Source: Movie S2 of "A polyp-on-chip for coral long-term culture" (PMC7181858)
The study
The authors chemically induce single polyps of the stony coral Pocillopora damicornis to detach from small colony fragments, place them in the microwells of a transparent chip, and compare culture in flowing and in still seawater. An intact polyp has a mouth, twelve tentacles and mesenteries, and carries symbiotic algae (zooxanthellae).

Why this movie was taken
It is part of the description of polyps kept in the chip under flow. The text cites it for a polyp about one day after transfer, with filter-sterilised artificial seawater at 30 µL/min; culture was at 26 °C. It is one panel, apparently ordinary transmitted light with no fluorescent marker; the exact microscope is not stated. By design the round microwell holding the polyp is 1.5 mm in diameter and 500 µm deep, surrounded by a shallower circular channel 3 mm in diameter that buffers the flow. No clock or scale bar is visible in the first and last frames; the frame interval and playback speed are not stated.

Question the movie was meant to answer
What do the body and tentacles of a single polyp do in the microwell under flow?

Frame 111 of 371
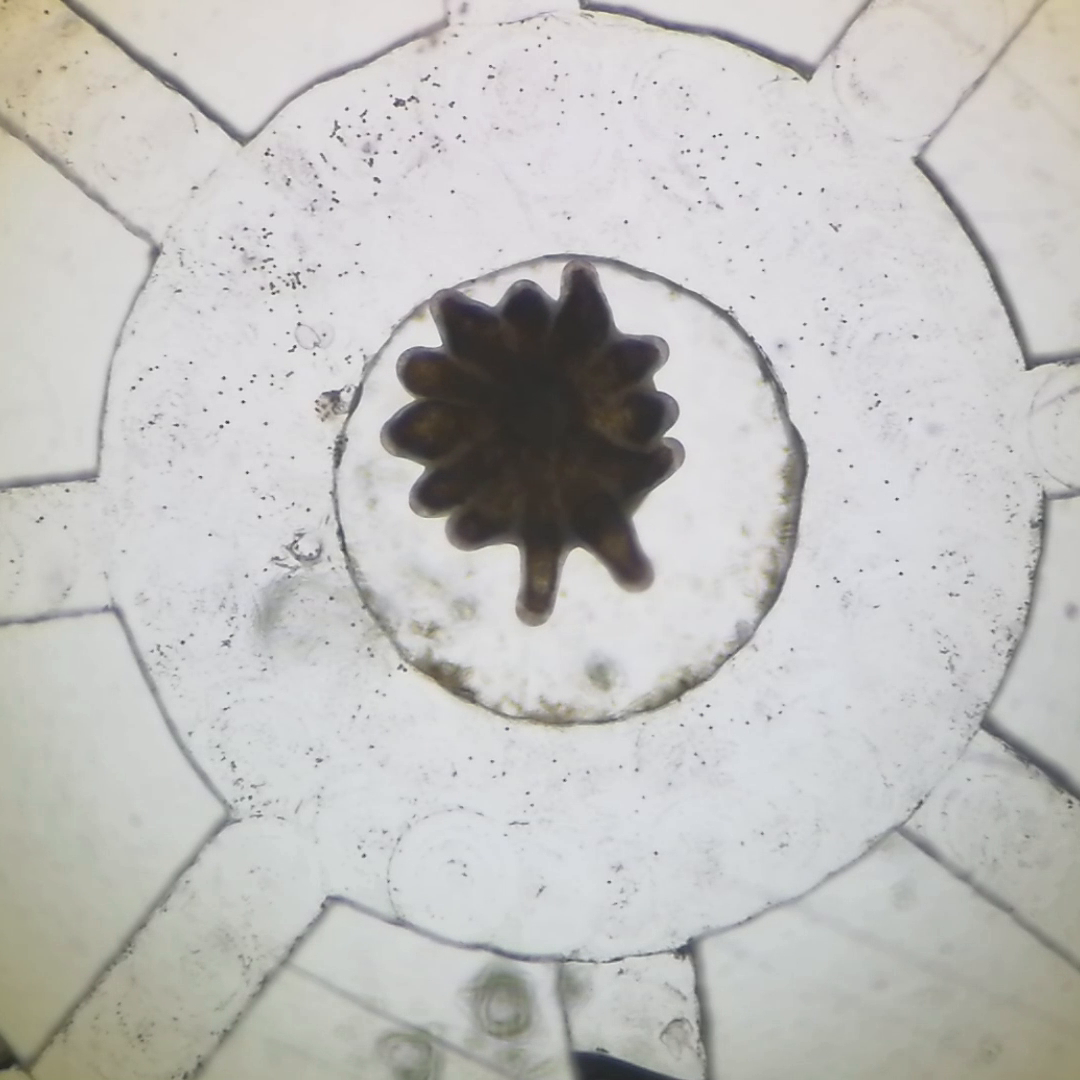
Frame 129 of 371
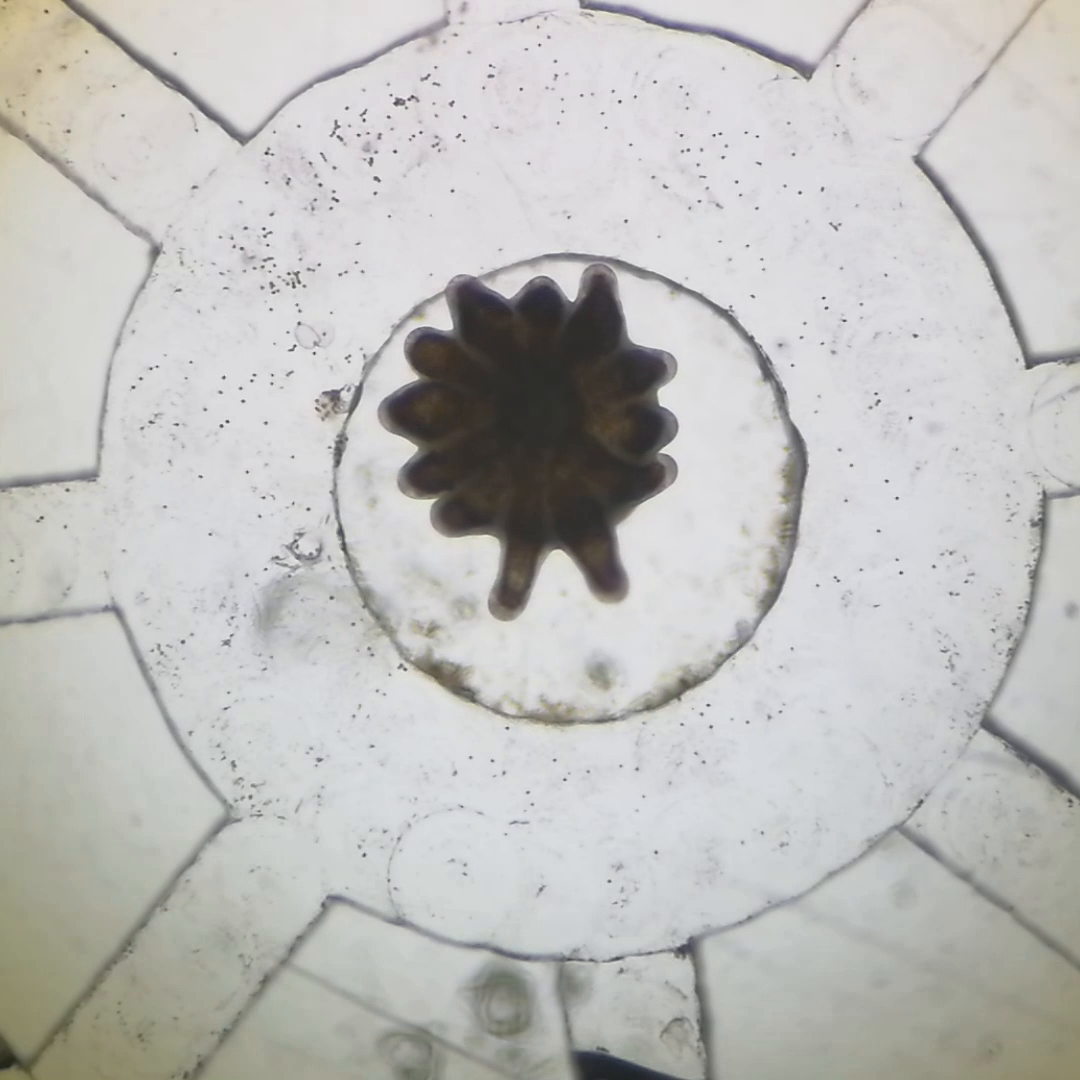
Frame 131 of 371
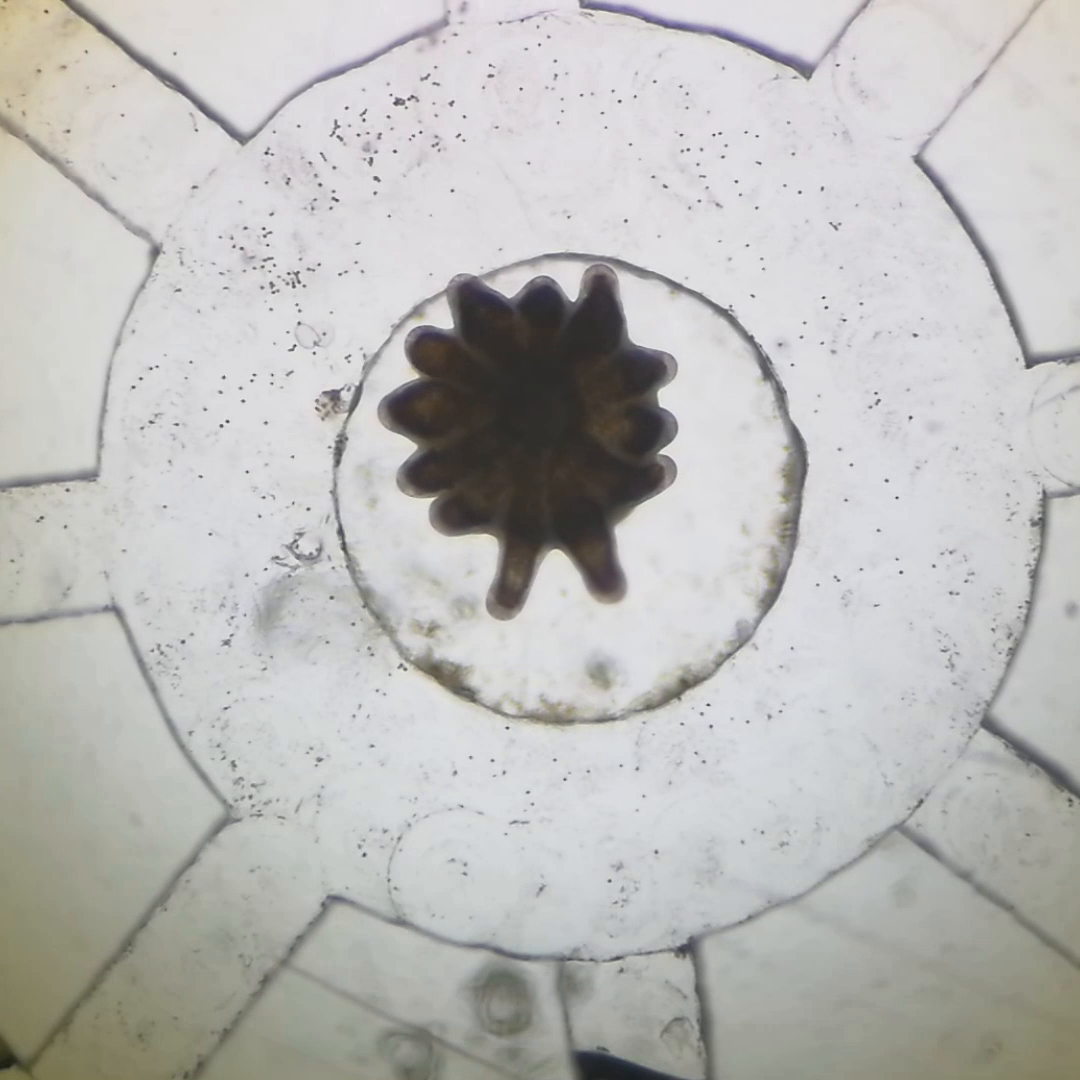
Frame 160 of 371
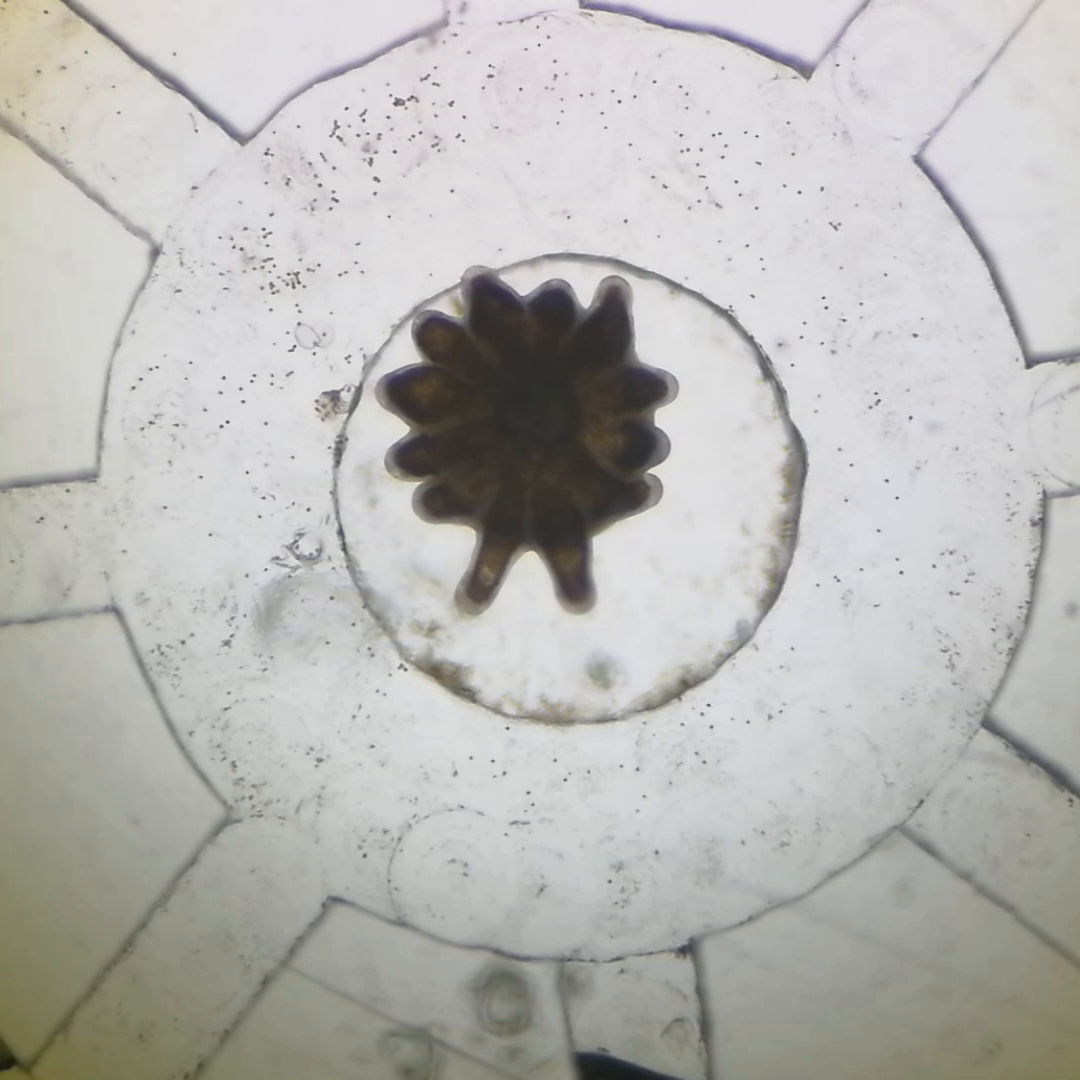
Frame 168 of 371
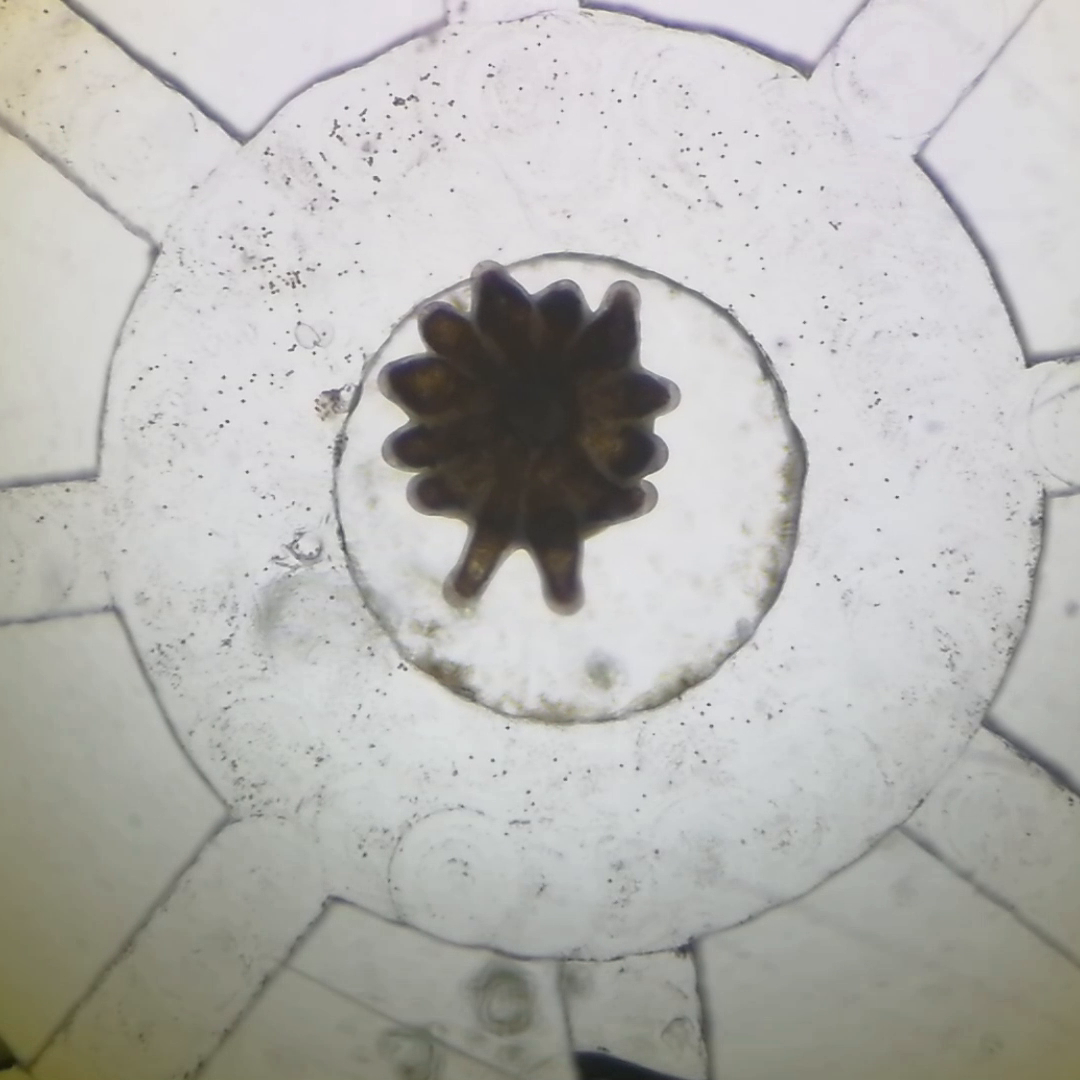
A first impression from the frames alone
Slow phases may recur about once per tentacle spacing, as if the polyp were a gear brushing a pawl. Adding up the rotations in the notes, the clear slow phases fall near about 60, 90, 120 (mild) and 150 degrees of cumulative turn. That is close to the 30 degree spacing of twelve tentacles. By eye, each slow phase overlaps the passage of a successive tip along the same stretch of upper-left wall (around frames 111-138, 190-216, 243-264, 293-306 and 317-359). No slow phase is seen near 30 degrees (about frames 85-100). There the tip due at that spot belongs to a short tentacle that stays well inside the wall. This would explain the uneven pace by body geometry and a roughly steady push, without changes in ciliary beating or pumping. It is an inference from four or five irregular cycles and rough rates, so coincidence is possible.

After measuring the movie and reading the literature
Coral polyp turns slower as tentacles pass debris
In one movie of one coral polyp turning slowly in its well, 5 of 6 slow spells came while a tentacle tip that reaches the wall was passing the same small stretch of wall, next to a scrap of debris, and the one shorter tentacle that cleared the wall passed it without any slowing; why the polyp slows was not tested.

First, what could not be tested. This is one polyp in one movie, turning less than half a turn, with no still-water, clean-well or second-turn comparison; the other movie is a confocal rendering. The cause of slowing is therefore untested.

What is seen: about one day after transfer, a twelve-tentacled polyp turns 166 degrees clockwise at 0.15 to 1.06 degrees per frame, and three separate masks give the same curve. There are six slow epochs. In five of the six, a tentacle tip that reaches the wall is at the same stretch, about 239-251 degrees at the upper left. Tips 8, 6, 5 and 3 account for these, tip 3 for two; tip 4 gives only shallow dips. The sixth, brief and mild, does not fit, since other tips crossed that angle fast. Tip by tip, four of five passages are slower there than on both sides; for tip 8 only the release is seen. The one short tip that crosses, tip 7, stays some 74 um clear and shows no slowing (0.99 degrees per frame).

I added a hold-out test. The spot chosen from the first half of the movie predicts the second half (p = 0.024), and the reverse holds (p = 0.039). Less favourably, the whole-movie circular-shift test gives p = 0.058, and there is no autocorrelation peak at 30 degrees. The pattern follows the irregular tips, not a clean gear. Tips 3 and 4 each give two dips, and the reader's frames are 5-20 early.

The reader's mechanism, braking at the nearest wall, needs narrowing. Some tip touches or nears the wall nearly always, tip 8 slides along it during the fastest run, and smallest gap does not predict rate (r = 0.17). A fixed wall spot at 244 degrees describes the data better than the point nearest the polyp (0.75 against 0.32; difference not tested for significance). A brown scrap and a dark dot sit at about 237 and 244 degrees. A snag or sticky patch there is a reasonable inference, but no tip bends visibly and the scrap's movement could not be measured cleanly. Chance changes of drive remain possible. What turns the polyp, cilia or flow, is not visible.

The paper says only that the polyp "could move freely". All six figures were opened and none shows turning; of Fig. S7 only the caption was readable. Bailed-out polyps of this species are already known to move continually by ciliary action (PMC9723675). What is left is a small mechanical detail in one animal, probably owed to its well. Several turns filmed in a clean, wider well would decide it.

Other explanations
1) Crowding at the closest wall point: the polyp is off centre towards 240-260 deg. Against: the nearest-point frame fits less well (0.32 against 0.75). About 15%; same family of braking. 2) Changes of drive (cilia, tentacle posture, pump) coinciding by chance. For: six epochs, whole-movie circular-shift p=0.058, double dips at f259/275 and f308/330, local maxima at f266 and f317 with a tip still at 244-250 deg, the misfit at f359-361. Against: hold-out in both directions and the skipped tip 7. About 25%. 3) Light or operator disturbance: brightness changes near f224-236 and f283-293 fall in fast phases, which counts for it; but r=0.14 with brightness change, and the largest speed-up (f65-115) has none. About 5%. 4) Tracking artefact: three masks agree. 5) A second contact: long tip 1 crosses the left rim at 184-205 deg from f290 and may add to the late slow epochs. 6) Uneven frame interval: unknown, cannot be excluded.

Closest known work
Nearest: PMC9723675 (opened at keywords). It reports that bailed-out P. damicornis polyps showed "continual movement due to ciliary action". Same: detached polyp of this species in a flow system keeps moving. Left as new: the uneven turning rate and its link to tip position at one wall spot, in one polyp. PMC4785229 (opened at keywords): P. damicornis polyps in microwells, ciliary vortices, settlement onto glass within 12 h. Same: polyp in microwell. Differs: settled polyps, no rotation in the passages. PMC5580424 (opened, no keyword match). PMC7200650 and PMC13111671 (search openings only): ciliary surface currents of corals and cnidarians. The stick-slip search gave only physical friction papers.

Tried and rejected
Smallest tip-wall gap as predictor of rate: r=0.17, rejected. Strict 30 deg periodicity: rejected (-0.19 at 30 deg; about +0.2 at 55-60). Tip bending and snap-back: at most about 2 deg, not timed to the slow phases. Debris pulled and released: template moved 6 px down and back but also before any release, with occlusion; inconclusive. Nearest-wall-point frame: weaker than a fixed spot. Brightness: weak. Centre speed: r=0.46 with rate, not diagnostic. The sixth slow epoch (tip 2), counted as fitting in my first version, is now counted against. A check gave no output and was redone.

